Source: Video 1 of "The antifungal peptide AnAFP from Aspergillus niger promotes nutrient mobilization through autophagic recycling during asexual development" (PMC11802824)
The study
The authors study what the antifungal peptide AnAFP does inside the filamentous fungus Aspergillus niger that produces it, by switching its gene (anafp) off or on and examining growth, autophagy, gene expression and protein location.

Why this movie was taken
To follow the activity of the anafp promoter across a whole colony. Strain PK2.9 lacks the anafp gene; the anafp promoter drives luciferase instead. The colony grows on solid complete medium agar containing luciferin, the luciferase substrate, and is photographed from the bottom in darkness as a time lapse of long exposures. Greenish-yellow light is luminescence and reports promoter activity; mycelium that emits no light may not be visible. One panel, a single colony. The paper does not identify the bright objects at the frame edges. Frame interval, total duration and scale are not stated, and no clock or scale bar is visible in the frames supplied.

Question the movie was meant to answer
Where in the colony is the anafp promoter active, and does this change as the colony grows?

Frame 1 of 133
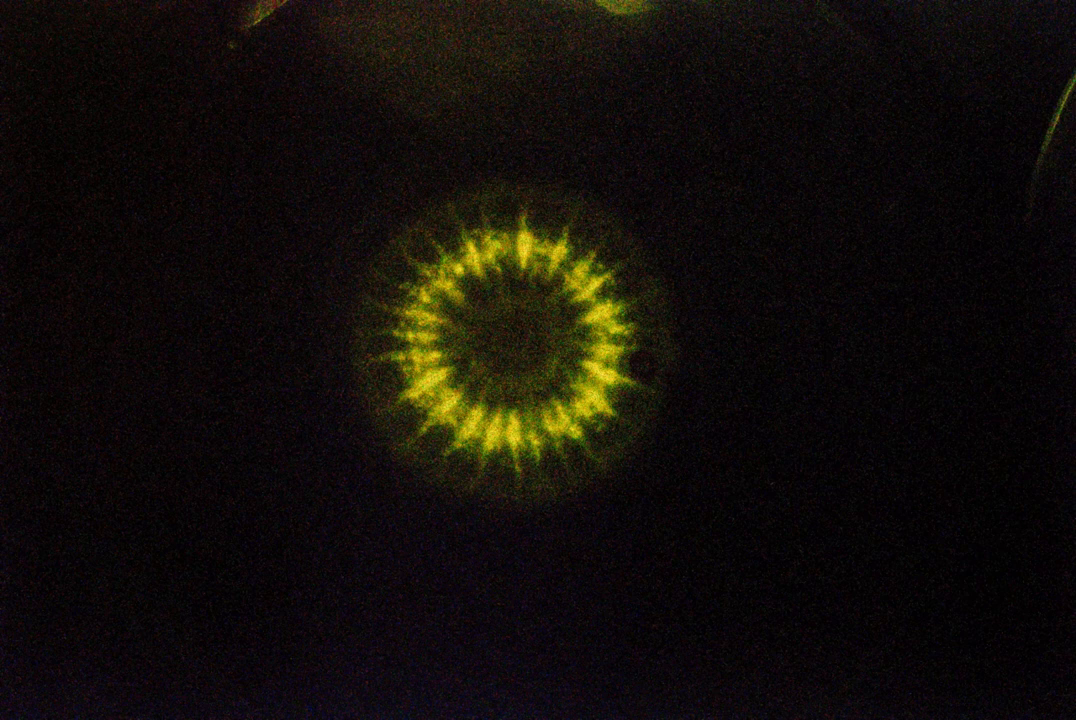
This is a single *Aspergillus niger* colony, a radially growing network of branched, septate hyphae. Hyphae extend at their tips, so the youngest mycelium lies at the margin and the oldest at the centre, and distance from the centre roughly records age and nutrient history. In other work on *A. niger*, *anafp* expression has been linked to nutrient limitation and autophagy. Here luciferase replaces the gene, so light reports promoter activity in a colony that makes no AnAFP. Light also requires ATP, oxygen and luciferin, so darkness need not mean a silent promoter.

The colony is already established, and its promoter activity is zoned: a strongly luminescent ring surrounds a dim, though not entirely dark, centre. Outside the ring, a faint halo probably marks younger mycelium with weak activity, although light scattered in the agar could contribute, and non-luminous hyphae may reach further. The promoter therefore seems strongest in mycelium of intermediate age, behind the growing front. The ring is broken into radial spokes tapering outward, so neighbouring sectors differ in output, perhaps through local differences in hyphal density or in expression. The dim centre could reflect promoter shutdown, low metabolic activity or exhausted substrate. Later frames can test whether the ring moves outward with growth or stays in place.

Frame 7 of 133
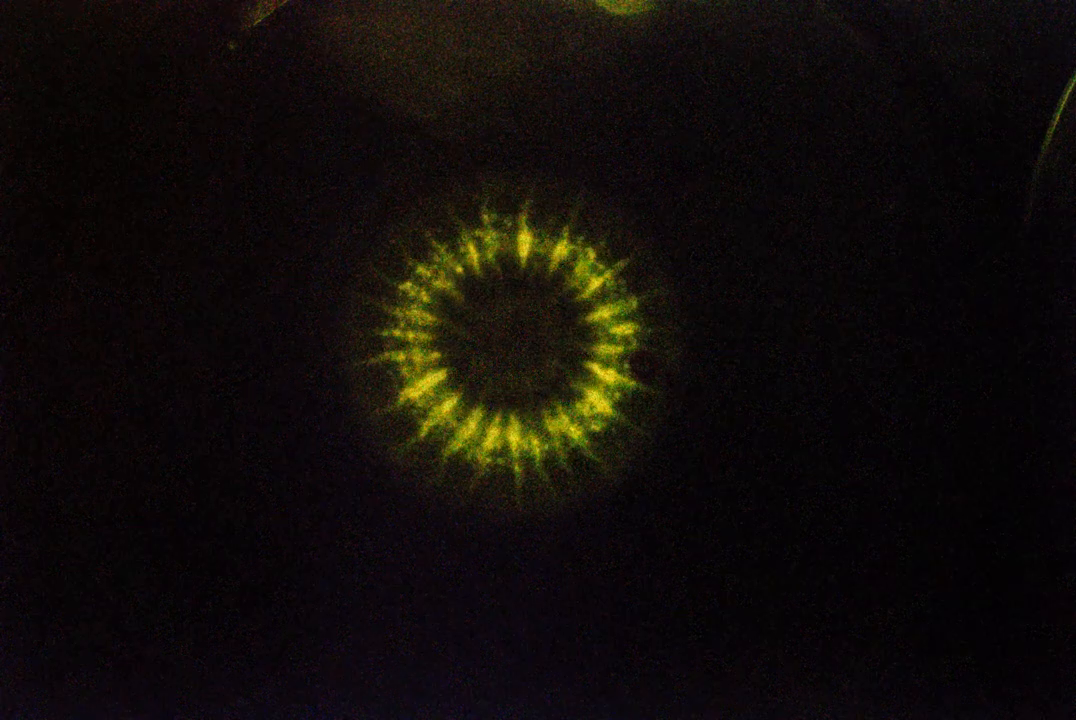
The luminous zone is beginning to shift outward: promoter-driven light fades in the older mycelium along the ring's inner edge while it strengthens slightly farther out. The dark centre widens and dims gradually, the spokes lengthen a little toward the margin, and new patches light up on the outer flank, most clearly in the upper sectors. Because one side loses light as the other gains it, a uniform drop in exposure or luciferin cannot explain the change.

The brightest spoke cores stay where they were, so this is not luminous material moving. More likely, successive zones of fixed mycelium switch the promoter on as they age or as local nutrients fall, then lose signal as expression drops and existing luciferase decays. Local loss of ATP, oxygen or luciferin could also darken the inner edge. Spokes keep their angular positions while the ring between them thins, which suggests that sector differences are lasting. The faint halo also spreads slightly, consistent with continued growth at the margin.

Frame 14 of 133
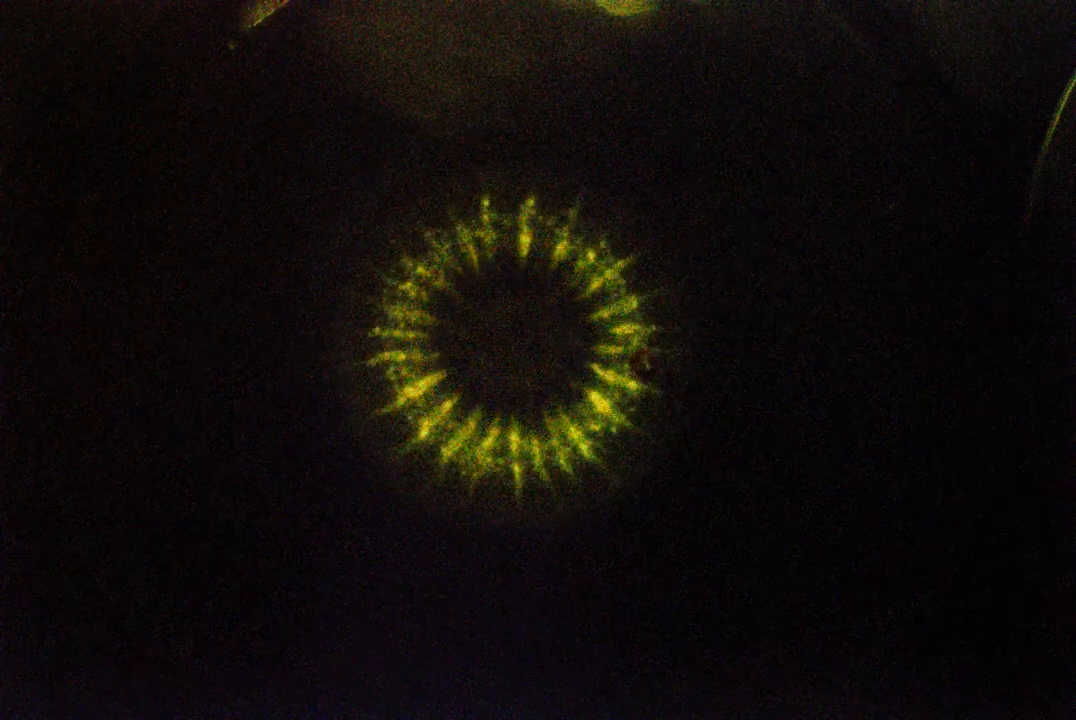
The colony still loses promoter-driven light faster than it gains it, and the luminous band is breaking into separate radial strands. The mycelium between spokes dims most and the broad spoke cores narrow, while the outer ends of several spokes hold or gain light, most clearly at the top. This gradual loss, with local gains, fits promoter output falling in the older part of the band while residual luciferase decays, and activity persisting or starting nearer the margin. Reduced ATP, oxygen or luciferin in the older mycelium remains possible.

The spokes keep their positions, so they are probably hyphal bundles or sectors with denser mycelium or longer-lasting expression; luminescence cannot separate these. The outer halo dims too, so part of it may be light scattered from the ring. Its outer limit nevertheless moves outward by roughly a tenth of its radius, which favours a growing margin with weak activity. A round dark spot on the right flank, in the same place since frame 1, now looks reddish as the luminous zone reaches it. It does not move with the colony, so it is probably not an expression feature.

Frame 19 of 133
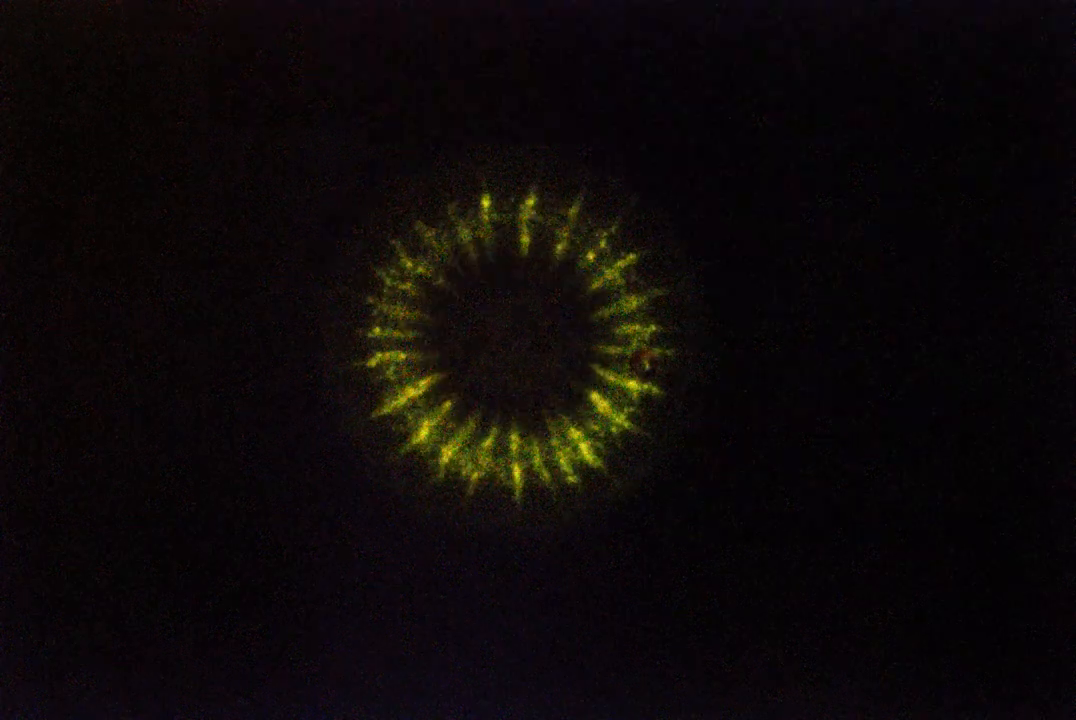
Promoter activity keeps moving outward along fixed radial strands. Light drains from the inner ends of many spokes, and the dark centre widens. At the same time, outer ends brighten or lengthen, most clearly at the top, where the brightest part of two spokes is now near the tip, and on the right flank. The shift is gradual, as expected if mycelium nearer the margin begins expressing while luciferase decays farther in. The upper-left sector dims most and the lower spokes stay bright, so sectors probably pass through this sequence at different rates.

The objects at the frame edges vanish abruptly while the ring continues without a step, so they were probably lit by stray light and the ring's signal is the colony's own. The faint halo also survives the loss of stray light and keeps a fairly defined outer limit beyond the spokes, so it is not simply reflected stray light. Weakly expressing marginal mycelium is the likelier source, although light scattered from the spokes could still contribute. The dark reddish spot stays in place.

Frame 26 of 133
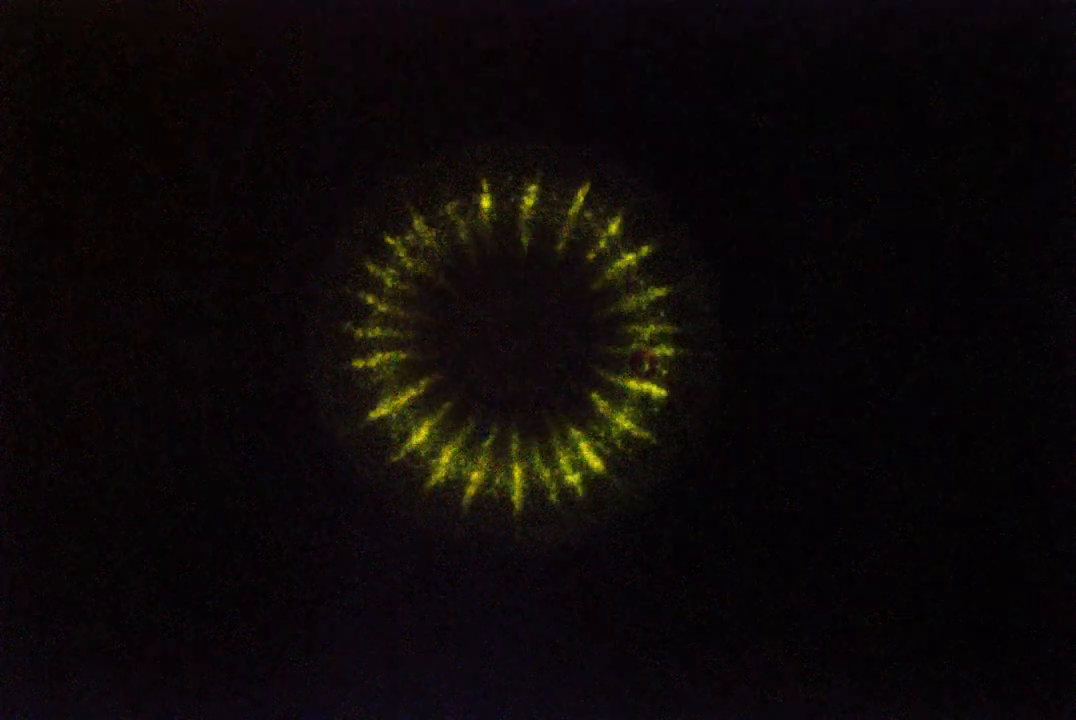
The colony is renewing promoter activity closer to its margin, so gains now roughly keep pace with losses. Spokes on the upper right and right flank brighten and lengthen outward, while luminescence drains from the inner ends of most spokes and from the mycelium between the lower ones. The upper-left sector, which had dimmed most, lights up again at its outer end. Its earlier fading was therefore probably a lag between inner loss and outer onset rather than lasting shutdown, and the sectors now look more synchronous.

New light extends existing radial lines, as expected if successive segments of the same hyphal tracts or dense sectors switch on as they mature; local nutrient decline is a plausible trigger. The faint halo's limit also creeps outward, staying ahead of the spokes. That fits strong expression trailing a growing front, although scatter from an outward-shifting source would look similar. Renewed light argues against colony-wide luciferin exhaustion, but local shortage of substrate, oxygen or ATP could still darken the centre.

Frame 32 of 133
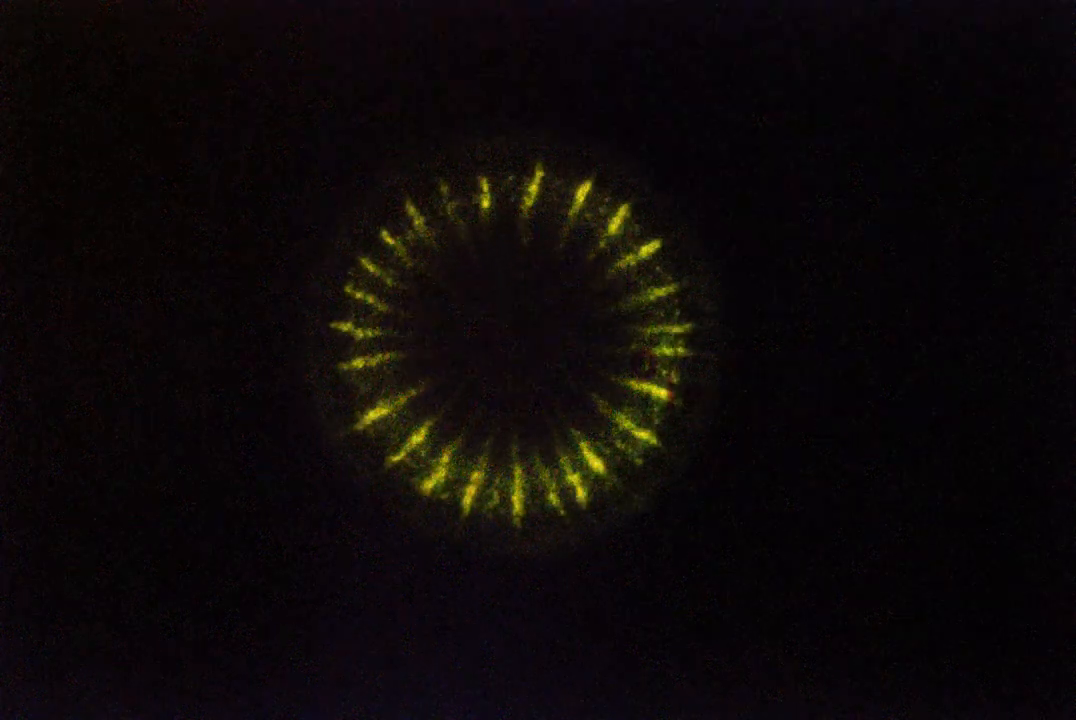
The colony continues to pass promoter activity outward, now more evenly around its circumference. Luciferase signal drains from the inner ends of most spokes, widening the dark centre, while outer ends brighten or lengthen, most clearly on the upper right and left flanks. The change is gradual, consistent with onset in maturing mycelium roughly balancing decay behind it.

In the upper-left sector, diffuse patches resolve into narrow, separate strands, so this sector is catching up with the rest. Expression is therefore probably being concentrated in particular radial tracts, although denser hyphae there would look the same. Not every tract keeps pace: one bright spoke at the top shortens and dims while its neighbour extends, which points to local control or local supply. Weaker, grainy light persists between the lower and right-hand spokes, so the mycelium there is not silent.

The faint halo still lies beyond the spoke tips, and its outer limit creeps outward by a few per cent, about as expected if the margin keeps growing ahead of the strongly expressing zone.

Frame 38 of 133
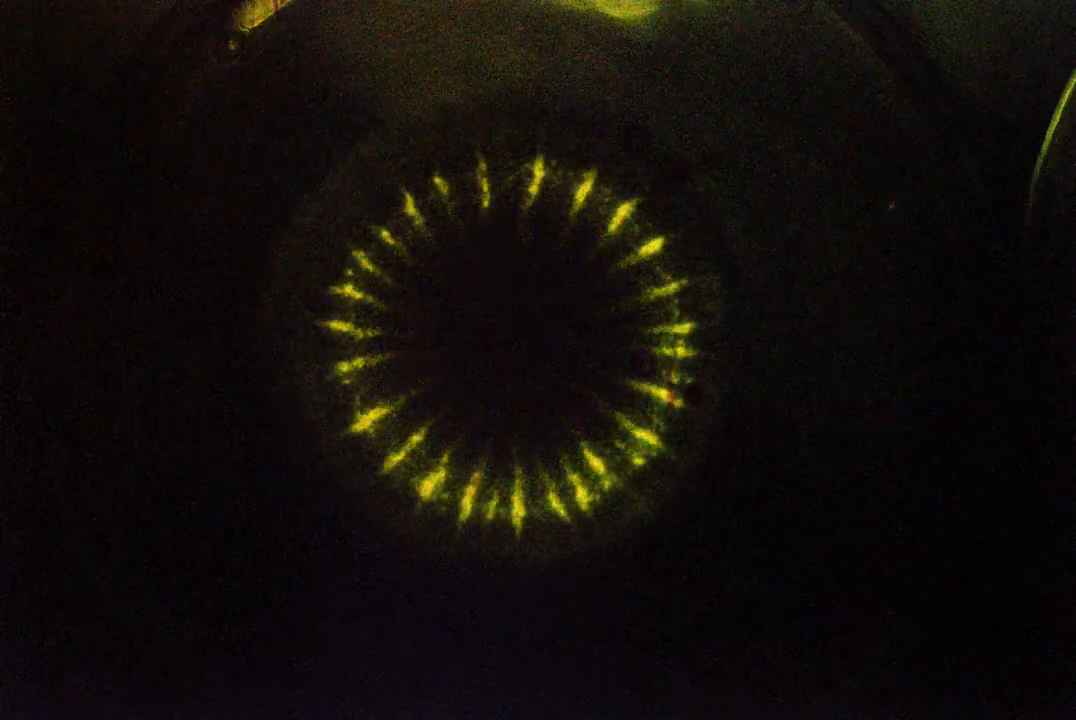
The colony keeps shifting promoter activity outward, and for the first time gains clearly outweigh losses, so total output rises. Luciferase signal still drains from the inner ends of the spokes, most clearly on the right, but tips on the left and upper-left flanks lengthen or brighten and most outer segments intensify, so the luminous band becomes narrower and brighter around a wider dark centre. The rise begins while the scene is still free of stray light, so it is largely the colony's own. It argues against a simple run-down of luciferin at this stage and fits many tracts reaching strong expression together.

The top spoke that had shortened now extends a thin, dim tip outward, and its left neighbour brightens at its outer end. The earlier shortening was therefore probably a delay, not lasting local failure. Grainy light also persists between the lower-right spokes, so activity there is not confined to the main tracts.

Stray light returns abruptly at the end and makes a dim disc discernible well beyond the spoke tips. This probably outlines younger mycelium with little or no promoter activity, supporting strong expression behind the growing margin, although uneven illumination makes the true edge uncertain.

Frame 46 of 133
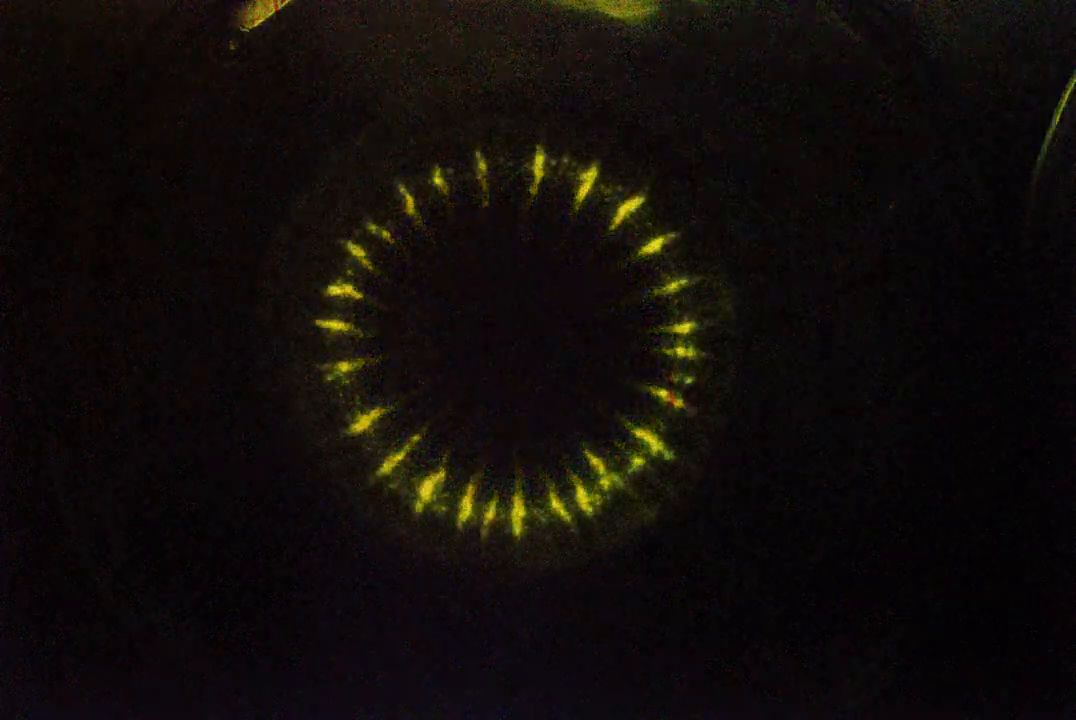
The colony's promoter output rises a little further, peaks around frame 40 and then begins to fall, while the luminous band keeps moving outward and becomes narrower. Luciferase signal drains from the inner ends of nearly all spokes, most clearly on the right and lower right, so the dark centre widens. Meanwhile the upper and left-flank spokes gain a little length at their tips. Over the interval, loss behind exceeds gain ahead, as expected if luciferase decays in ageing mycelium faster than new segments reach full expression, although a gradual fall in local luciferin, oxygen or ATP would look similar.

The grainy light between the lower-right spokes contracts into discrete outer patches, while faint specks persist between the upper-right spoke tips. Weakly expressing mycelium between tracts therefore seems to follow the same outward sequence. The halo's outer limit moves out by a few per cent and the dim disc perhaps enlarges slightly, consistent with continued marginal growth. Stray light dips in the last frame and dims the whole scene a little, so part of the final drop is not biological.

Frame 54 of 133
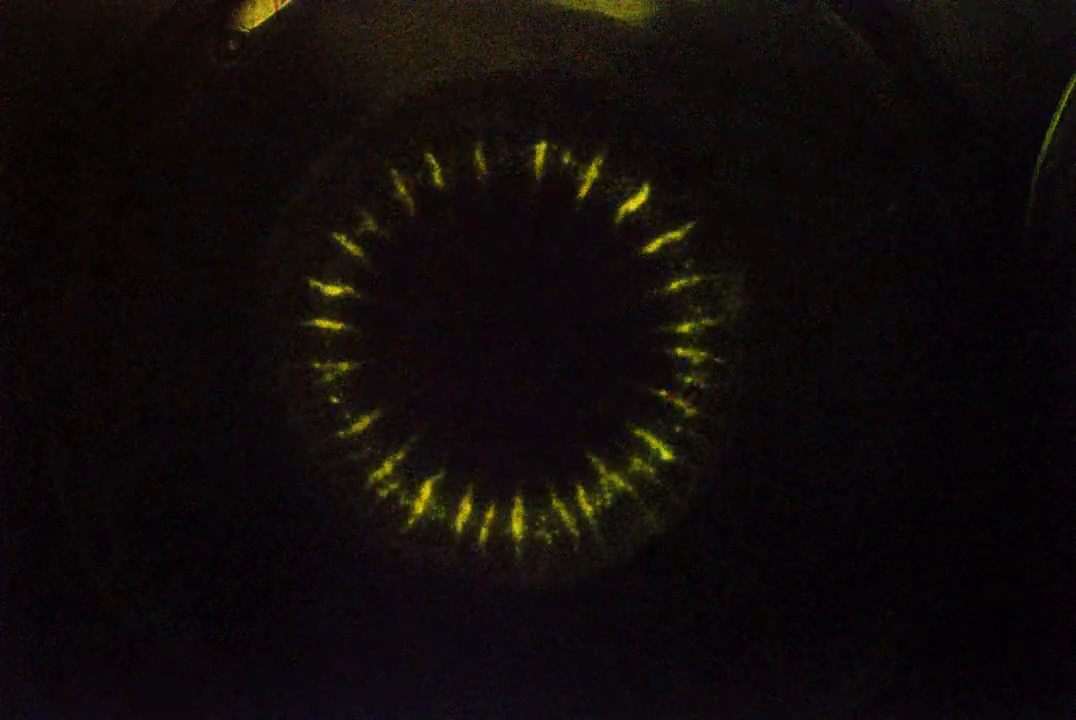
The colony keeps relaying promoter activity outward, but the strands carrying it become thinner and dimmer overall. Luciferase signal drains gradually from the inner parts of most spokes, enlarging the dark centre, while tips advance on the left flank and most clearly in one upper-right spoke. Local gains amid overall loss again fit onset ahead and decay behind. The dimming suggests that newly active segments contain less expressing mycelium or express less strongly, though falling luciferin, oxygen or ATP could contribute.

Some tracts also lose their compact form. On the lower left, a solid spoke breaks into branched, grainy patches, and the upper-left spokes become diffuse. New specks appear between the bottom spokes and outside the left flank. Activity is therefore probably spreading onto side branches or small hyphal clusters near the tracts, so the spokes are less strictly fixed lines than I suggested earlier. A reddish fleck beside a right-flank spoke fades. It lies farther out than the dark spot noted earlier, so it is a separate fixed feature, of unclear cause.

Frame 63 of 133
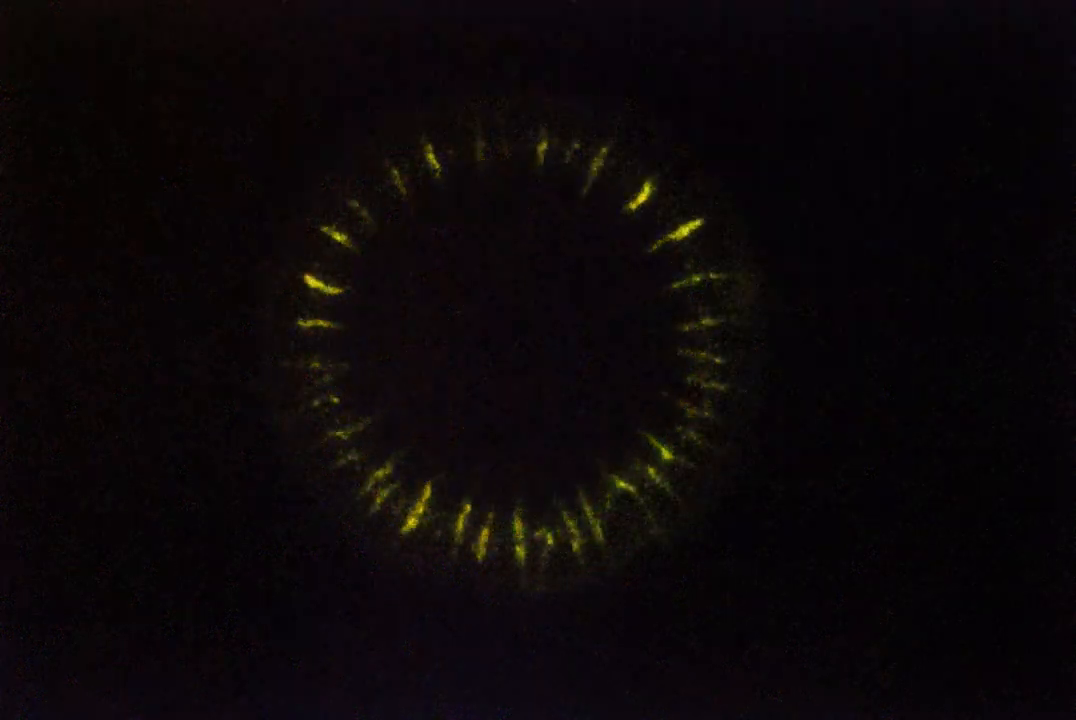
The colony keeps moving promoter activity toward its margin, but its radial tracts now differ more in output. Luciferase signal drains from the inner ends of nearly all spokes, widening the dark centre, while tips advance on the left flank and upper right. Two upper-right spokes and a few left-flank ones stay bright; those at the top, right and lower left dim to thin or grainy remnants. Losing stray light may lower the background, but dimming this uneven must be partly local, through weaker expression, sparser mycelium or less luciferin, oxygen or ATP.

Between the bottom spokes, scattered specks gather into a short strand. This suggests that hyphae between established tracts can form a new active tract, perhaps as branching fills the widening gaps.

The faint halo remains after the stray light goes and reaches slightly farther out, so it is not merely reflected stray light. It probably combines weak marginal expression with scatter from the spokes.

